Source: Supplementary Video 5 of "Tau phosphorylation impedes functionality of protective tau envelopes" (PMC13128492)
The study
The authors use purified proteins and cultured cells to test how phosphorylation of tau, an axonal microtubule-associated protein, affects its binding to microtubules. Tau can bind as single diffusing molecules or cooperatively, in cohesive layers called envelopes.

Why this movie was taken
It is the active-kinase condition of a tau-removal test; other chambers received heat-deactivated kinase or no kinase. There are no cells. Taxol-stabilised microtubules made from pig brain tubulin are fixed to a coverslip and seen label-free by interference reflection microscopy (black). Human tau made in bacteria, so with little phosphorylation, carries a green fluorescent tag (GFP in the caption, mNeonGreen in the methods) and is shown in magenta, imaged by TIRF. After incubation with 10 nM tau, free tau is flushed out with buffer containing active Cdk5/p35 kinase. Single merged panel, 64 frames. The printed clock ends at 04:55 min; the first label is hard to read, probably -00:20, which would give 5 s per frame. Scale bar 5 µm.

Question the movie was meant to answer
What happens to the tau signal along the microtubules, where and how fast, when free tau is removed in the presence of active Cdk5?

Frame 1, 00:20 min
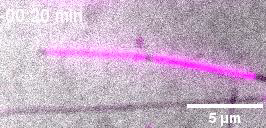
Tau is held on this Taxol-stabilised microtubule at high density, most likely as a cohesive envelope, in equilibrium with 10 nM free tau. The clock probably reads -00:20, so this should be the state before the flush. Tau binds the outer lattice mainly through its repeat and proline-rich regions. In earlier in vitro work it either diffused as single molecules or assembled cooperatively into envelopes with sharp edges, on a compacted lattice.

The tau signal fits an envelope: it runs continuously for about 14 µm but stops abruptly where the bare microtubule continues, visible by its own interference contrast. A narrow tau-poor gap interrupts it, so there may be two abutting envelopes, the one toward the bare segment brighter. The neighbouring microtubule carries little tau despite sharing the same solution, as expected if envelope formation depends on nucleation or lattice state. One frame cannot prove cohesion, however.

Flushing stops rebinding from solution, so the remaining tau will report how firmly it holds. Cdk5/p35 phosphorylates serines and threonines followed by proline, many flanking the repeats, and could weaken tau–lattice or tau–tau contacts. Retreat from edges, internal breaks or uniform thinning would point to different routes of loss; attributing them to kinase activity needs the control chambers.

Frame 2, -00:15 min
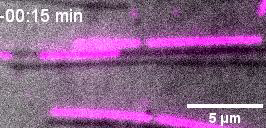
Tau has not visibly left or spread. The clock now confirms the first frame was -00:20, so both frames precede the nominal flush and tau should still be exchanging with the 10 nM pool. The slide shifted by about 4 µm, perhaps from handling the chamber: the microtubule with the tau-poor gap is now the lowest one, and its gap persists, so it was not a momentary fluctuation.

The newly visible microtubules strengthen the envelope reading. Tau forms dense segments with abrupt ends, separated by short gaps or followed by long, nearly bare lattice. Filaments in the same solution thus hold two distinct binding states, as expected if bound tau recruits or stabilises more tau beside it; non-cooperative binding to a uniform lattice should be more even.

Tau lies slightly to one side of every microtubule here, probably because the sample moved between channels, not because tau detached. Brightness should not be compared across this shift.

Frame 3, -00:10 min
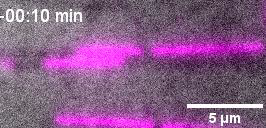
Tau still shows no convincing net loss or growth. Its dense segments keep nearly the same lengths and order, and the main gaps persist while the sample shifts by roughly half a micrometre. Because the clock is still before the nominal flush, this persistence fits stable tau-rich domains in which bound and free molecules should still be exchanging. It does not yet show how long tau stays bound without a free pool.

The gap on the upper microtubule looks slightly wider, but the signal is also blurred and dimmer nearby, so edge retreat is not established. The apparent fusion of the two overlapping segments is likewise better explained by blur than by tau bridging neighbouring microtubules.

Tau now lies closer to its microtubules' interference signal, although that signal is itself blurred, which supports channel mismatch as the cause of the earlier sideways offset of about 0.7 µm. The two dark lines seen between the tau segments were therefore the tau-carrying microtubules themselves, not extra bare filaments. Allowing for the offset, one of them still continued for at least 9 µm beyond the end of its tau segment with almost no tau, so dense and nearly bare stretches did coexist on a single microtubule.

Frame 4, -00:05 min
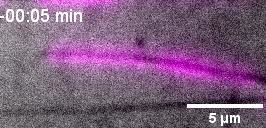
Tau still covers the same stretch of lattice, so nothing shows that it has begun to leave. The slide has shifted again by roughly 4 µm, probably from handling before the flush. The central microtubule matches the lowest one in the previous frame: its tau segments keep their order, with a weak spot where the gap was. Tau again spans about 14 µm, as in the first frame, and fades where dark lattice continues.

The tau signal is fainter and spread to both sides of the microtubule. Defocus or movement during exposure explains this better than dissociation, which would dim tau without widening its profile. The blurred gap cannot be read as tau filling in.

The lower neighbour adds a second example of the two binding states: its interference signal is clear, yet almost no tau lies on or beside it, so channel mismatch cannot explain this bare lattice. At the same nominal free tau, one microtubule is densely covered and another nearly empty, consistent with cooperative binding, though lattice differences could contribute.

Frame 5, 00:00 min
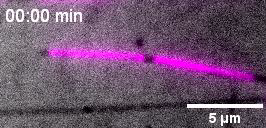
Tau still occupies its full territory at the nominal moment of the flush, so neither loss of the free pool nor Cdk5 has yet had a visible effect. Back in focus, tau forms two dense segments of about 6 to 6.5 µm each, and the gap of roughly 0.8 µm or less between them is clear again. That confirms the previous dimming and filled-in gap were blur; likewise, the brighter signal now need not mean that more tau has bound.

The sharp borders matter biologically: tau stops abruptly at the gap and at the far end, where the dark lattice continues, as expected for two cohesive envelopes. The lower microtubule remains nearly bare. The dark spot in the gap is simply exposed lattice: its interference signal is no darker there than under the tau on either side, so no adsorbed body is visibly holding the envelopes apart.

This is a good reference for what follows: four envelope boundaries, two flanking the gap, from which tau could retreat. A dark particle has settled on the bare neighbour since the previous frame, which fits solution moving through the chamber, but whether active kinase has already reached these microtubules is not visible.

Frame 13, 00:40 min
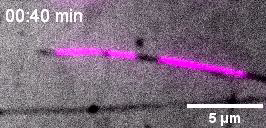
The envelopes have begun to come apart, and tau is leaving mainly from their borders. All four edges retreat while a fixed spot on the surface stays put. The two outer ends and the left side of the central gap each lose about 0.5 µm and its right side about 0.3 to 0.5 µm, so the gap widens to roughly 1.4 to 1.5 µm. Retreat is slow at first and faster after about 20 s. Border molecules have fewer tau neighbours, so they probably dissociate first and are no longer replaced.

The left envelope also begins to split. A dark particle settles on it at 00:10, and at first it only darkens the merged image there; tau clearly thins at the same place by 00:40. The particle may have disturbed tau or the lattice locally, or the coincidence may be chance. The remaining segments stay bright, which argues against strong uniform thinning, though the saturated display could hide some.

The microtubule remains visible where tau has gone, so tau is leaving an intact lattice. The delayed acceleration fits accumulating phosphorylation, but also gradual washout of free tau.

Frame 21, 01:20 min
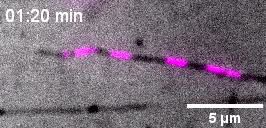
Tau is now being lost faster because the envelopes break internally, and each break creates two new borders from which tau can leave. The right envelope looks continuous at 00:45 but is split near its middle by 00:55, and that gap grows to 1.1 µm. Near the left outer end, a second break appears by 01:05; it isolates a piece under 1 µm long that fades to speckles. Dense coverage falls from roughly 11 to 7 µm, against about 1.5 to 2 µm lost in the previous 40 s.

Most borders still retreat at around 10 nm/s, so much of the gain comes from more borders. One is faster: the border facing the newest gap from the left recedes at nearly 30 nm/s, about three times its partner opposite. Four islands keep sharp edges, which fits tau–tau cohesion still protecting their interiors, although display saturation may hide thinning.

Breaks probably arise where several neighbouring molecules let go together and are not replaced. In the companion chamber with deactivated kinase, an envelope of about 8 µm shrank from its ends without visibly breaking, so loss of free tau alone seems an unlikely cause.

The exposed lattice stays continuous, but its left part begins to arch sideways. The bare neighbour loses contrast over about 4 to 5 µm, probably because it lifts from the glass.

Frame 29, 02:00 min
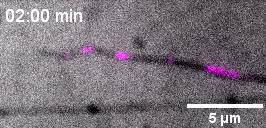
The remaining tau islands are now shrinking and also thinning from within, so loss is no longer confined to sharp borders. Dense coverage falls from about 7 to roughly 3 to 4 µm with no clear new break. The island just right of the central gap collapses: it shortens from about 1.5 to 0.6 µm by 01:45, then fades almost completely. Its border at the newer break keeps retreating at nearly 30 nm/s, about 0.7 µm in 25 s, while the opposite border moves much less.

The two islands on the left shrink to under 1 µm, the outermost also dimming. The rightmost island behaves differently: it keeps most of its length but grows dimmer and patchier. Slight defocus contributes at 02:00, but the dimming starts earlier and the second island stays bright, so blur or uniform bleaching alone is unlikely.

Phosphorylation throughout an island could loosen tau–lattice or tau–tau contacts this way, while small islands probably hold too few neighbours to stay cohesive. The underlying microtubule persists, but the arch near its left end deepens to about 0.35 µm as tau leaves and its path becomes roughly 1% longer. Loss of tau may let the lattice expand, or weakly held stretches may simply shift. Contrast on the faded stretch of the bare neighbour partly returns by 02:00, so that stretch was not lost.

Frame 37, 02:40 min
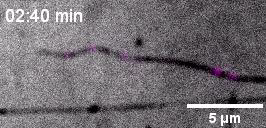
The last islands are losing their cohesive state: tau now disappears mostly by fading in place, and almost no dense coverage remains. The rightmost island, about 2.3 µm long, splits by 02:05 along its earlier dim patch. Its inner piece then loses roughly 0.5 µm from the border facing the bare lattice, while the outer end barely moves, and both pieces dim to remnants under 1 µm.

The islands fail at different times. The left one is already weak by 02:05, whereas its neighbour stays bright until about 02:15, then fades within 20 s. Meanwhile, the faint outermost remnant hardly changes, and focus has improved, so neither blur nor uniform bleaching explains the pattern.

Probably each island collapses once too few neighbours hold it together, with phosphorylation lowering that stability. The weak spots left behind may be residual, less cooperative tau or tau at favourable lattice sites. The exposed microtubule remains continuous.

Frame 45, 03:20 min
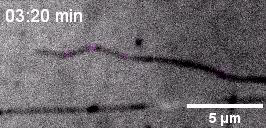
The last dense tau patches have collapsed, and what remains is probably a small, slowly exchanging population. The rightmost pair is still distinct at 02:45, then fades almost completely by 03:05. Both pieces lose signal largely in place, about as quickly as the island that failed just before 02:40. This supports the idea that a small patch collapses as a unit once too few neighbours stabilise it. The faint, variable haze left there could be isolated or diffusing tau, though it is close to background.

Three weak spots on the left stay put and barely dim over the same 40 s, so bleaching or defocus cannot explain the collapse. They lie partly at bends in the filament, but those bends developed while the envelopes were being lost, so curvature need not be what holds this tau; a defect or surface contact could do so. Image compression limits their positions to about half a micrometre.

The tau-covered microtubule remains continuous. The bare neighbour loses about 1.3 µm of dark contrast, and the stretch beyond turns brighter than background. Because contrast here had already faded and partly returned, this suggests lifting from the glass more than depolymerisation.

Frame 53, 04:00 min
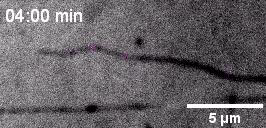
The residual tau is still leaving, but slowly and site by site, with no cooperative domain left to shrink. The outermost weak spot fades from 03:25 and is undetectable by 03:40. The middle spot holds until about 03:35 and then dims, while the third hardly changes. The spots I described as barely dimming are therefore long-lived but not permanent; signals this weak can drop out abruptly through image compression, so the exact times are uncertain. Their different lifetimes argue against uniform bleaching and suggest local differences in lattice shape, surface contact or the number of tau molecules. A faint signal near the outermost site at 04:00 could be diffusing or rebinding tau, but one frame near background cannot show this.

The haze at the right bend shrinks: its inner part reaches background by 03:40, while a trace persists at the outer part through 04:00. The exposed microtubule persists along its full length. On the bare neighbour, faint dark contrast extends again past its previous end as the bright patch weakens. This supports a segment lifting from the glass and settling back, since regrowth is unlikely without added tubulin.

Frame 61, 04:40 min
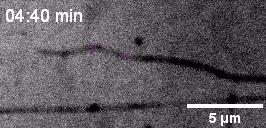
The system has nearly reached an endpoint: the envelopes are gone, and tau remains detectable only at two fixed sites near the left end, with no clear net loss over these 40 s. The middle and third spots keep their positions, the middle one flickering, so its earlier dimming has not continued to disappearance. Stationary signal lasting this long suggests slowly dissociating tau or repeated rebinding at favourable sites, perhaps defects or surface contacts. Tau that escaped phosphorylation is another possibility, but phosphorylation state is not visible here.

The last trace at the right bend is lost by 04:15, ending tau signal on that half of the microtubule. The faint signal near the outermost site is gone by 04:05 and does not return, so it was a brief binding event or noise, not recovery. The exposed microtubule persists, confirming that tau loss did not require lattice disassembly.

On the bare neighbour, faint dark contrast fluctuates and now reaches about 1 µm further toward the segment beyond the gap, as expected for a lifted stretch moving closer to the glass. Only comparison with the control chambers can assign the tau loss to Cdk5 activity.

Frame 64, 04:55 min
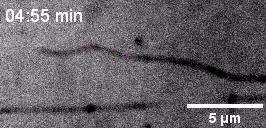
Tau has reached its endpoint for this recording: no further loss or recovery is visible, and only the two fixed sites near the left end keep a weak, flickering signal. Their persistence for over a minute fits tightly held tau or local rebinding, but their small contribution shows that nearly all the original tau depended on the cohesive state that has gone.

Across the movie, tau retreated from envelope borders, then envelopes broke internally, and the remaining islands collapsed in place. Dense coverage fell from about 12.5 to 13 µm to roughly half by 01:20–01:30 and was essentially gone by 03:05, while the microtubule stayed continuous. Washout alone is a poor explanation: in the companion movie with deactivated kinase, an 8 µm envelope still kept about 70% of its length after 5 min and shrank only from its ends. Phosphorylation weakening tau–lattice or tau–tau contacts is therefore the likelier cause, although one microtubule per chamber is few.

On the bare neighbour, the faint contrast near the gap shortens again, so this stretch still moves toward and away from the glass. A dark particle on the neighbour shifts by about 0.3–0.4 µm and partly returns while a nearby surface spot stays put, suggesting loose attachment.

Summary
Tau held itself on the lattice cooperatively: dense segments with sharp borders coexisted with nearly bare lattice in the same solution, as expected for envelopes whose molecules stabilise their neighbours. At the nominal flush (00:00), two segments covered about 12.5 to 13 µm of one microtubule. Without a free pool and with Cdk5 present, borders retreated, more clearly after about 00:20, mostly at roughly 10 nm/s and in one case near 30 nm/s. From about 00:40, envelopes also broke internally, creating new borders. By 01:20 four main islands covered about 7 µm. Coverage fell to 3 to 4 µm by 02:00, as islands shrank and also thinned. Small islands then faded largely in place, probably because too few neighbours remained, and dense tau was gone by 03:05. Two faint sites persisted to 04:55. The formerly covered microtubule stayed continuous but arched sideways as tau left. Phosphorylation probably weakened tau–lattice or tau–tau contacts; in other work phosphorylated tau stays for less time inside envelopes (PMC13714281). This movie does not show phosphorylation itself.

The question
Tau is almost completely lost within about three minutes, starting at envelope borders, then at internal breaks, and finally through collapse of whole islands. Coverage roughly halves by 01:20–01:30. The frames at 00:00, 00:40, 01:20, 02:00 and 03:05–03:20 show the sequence, and 04:55 shows no recovery. The deactivated-kinase movie supplies the comparison: an 8 µm envelope lost only about 30% of its length in 5 min, receded from its ends at about 5 nm/s at first, never visibly broke, and lasted over 40 min. Active kinase therefore goes with border retreat about twice as fast and, more importantly, with internal breaking. In the companion movie with active Cdk5 and 10 nM tau, a tau segment also receded at about 10 nm/s and was gone by about 04:10, which argues against washout as the main cause. Kinase arrival is not visible, display saturation may hide early thinning, and one microtubule per condition cannot give a general rate.

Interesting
First, the nearly straight microtubule arches from about 00:40 to 02:40, in step with tau loss, while its left end hardly moves. Its path becomes about 1.2% longer. Tau compacts taxol lattices in other work (PMC13619133), so its loss may let the lattice expand and buckle between anchors. I am fairly sure of the bending, less of the cause; flow or detachment could contribute, since the bare neighbour also moves. Fiducial-labelled microtubules with and without envelopes would test this.

Second, the left envelope split where a dark particle had settled at 00:10, whereas no particle marks the right envelope's break. Confidence in a causal link is low. The last tau sites lie near where two islands finally collapsed, so they could mark defects, surface contacts or tightly held tau. Repeated tau loading would show whether break and retention sites recur.

Third, the bare neighbour, continuous at the flush, loses contrast over 4 to 5 µm by about 01:10, partly regains it near 02:20, turns brighter than background by 03:15 and darkens again by 04:40. This reversibility favours lifting from the glass over lattice damage. Labelled tubulin and buffer-only flow would help.

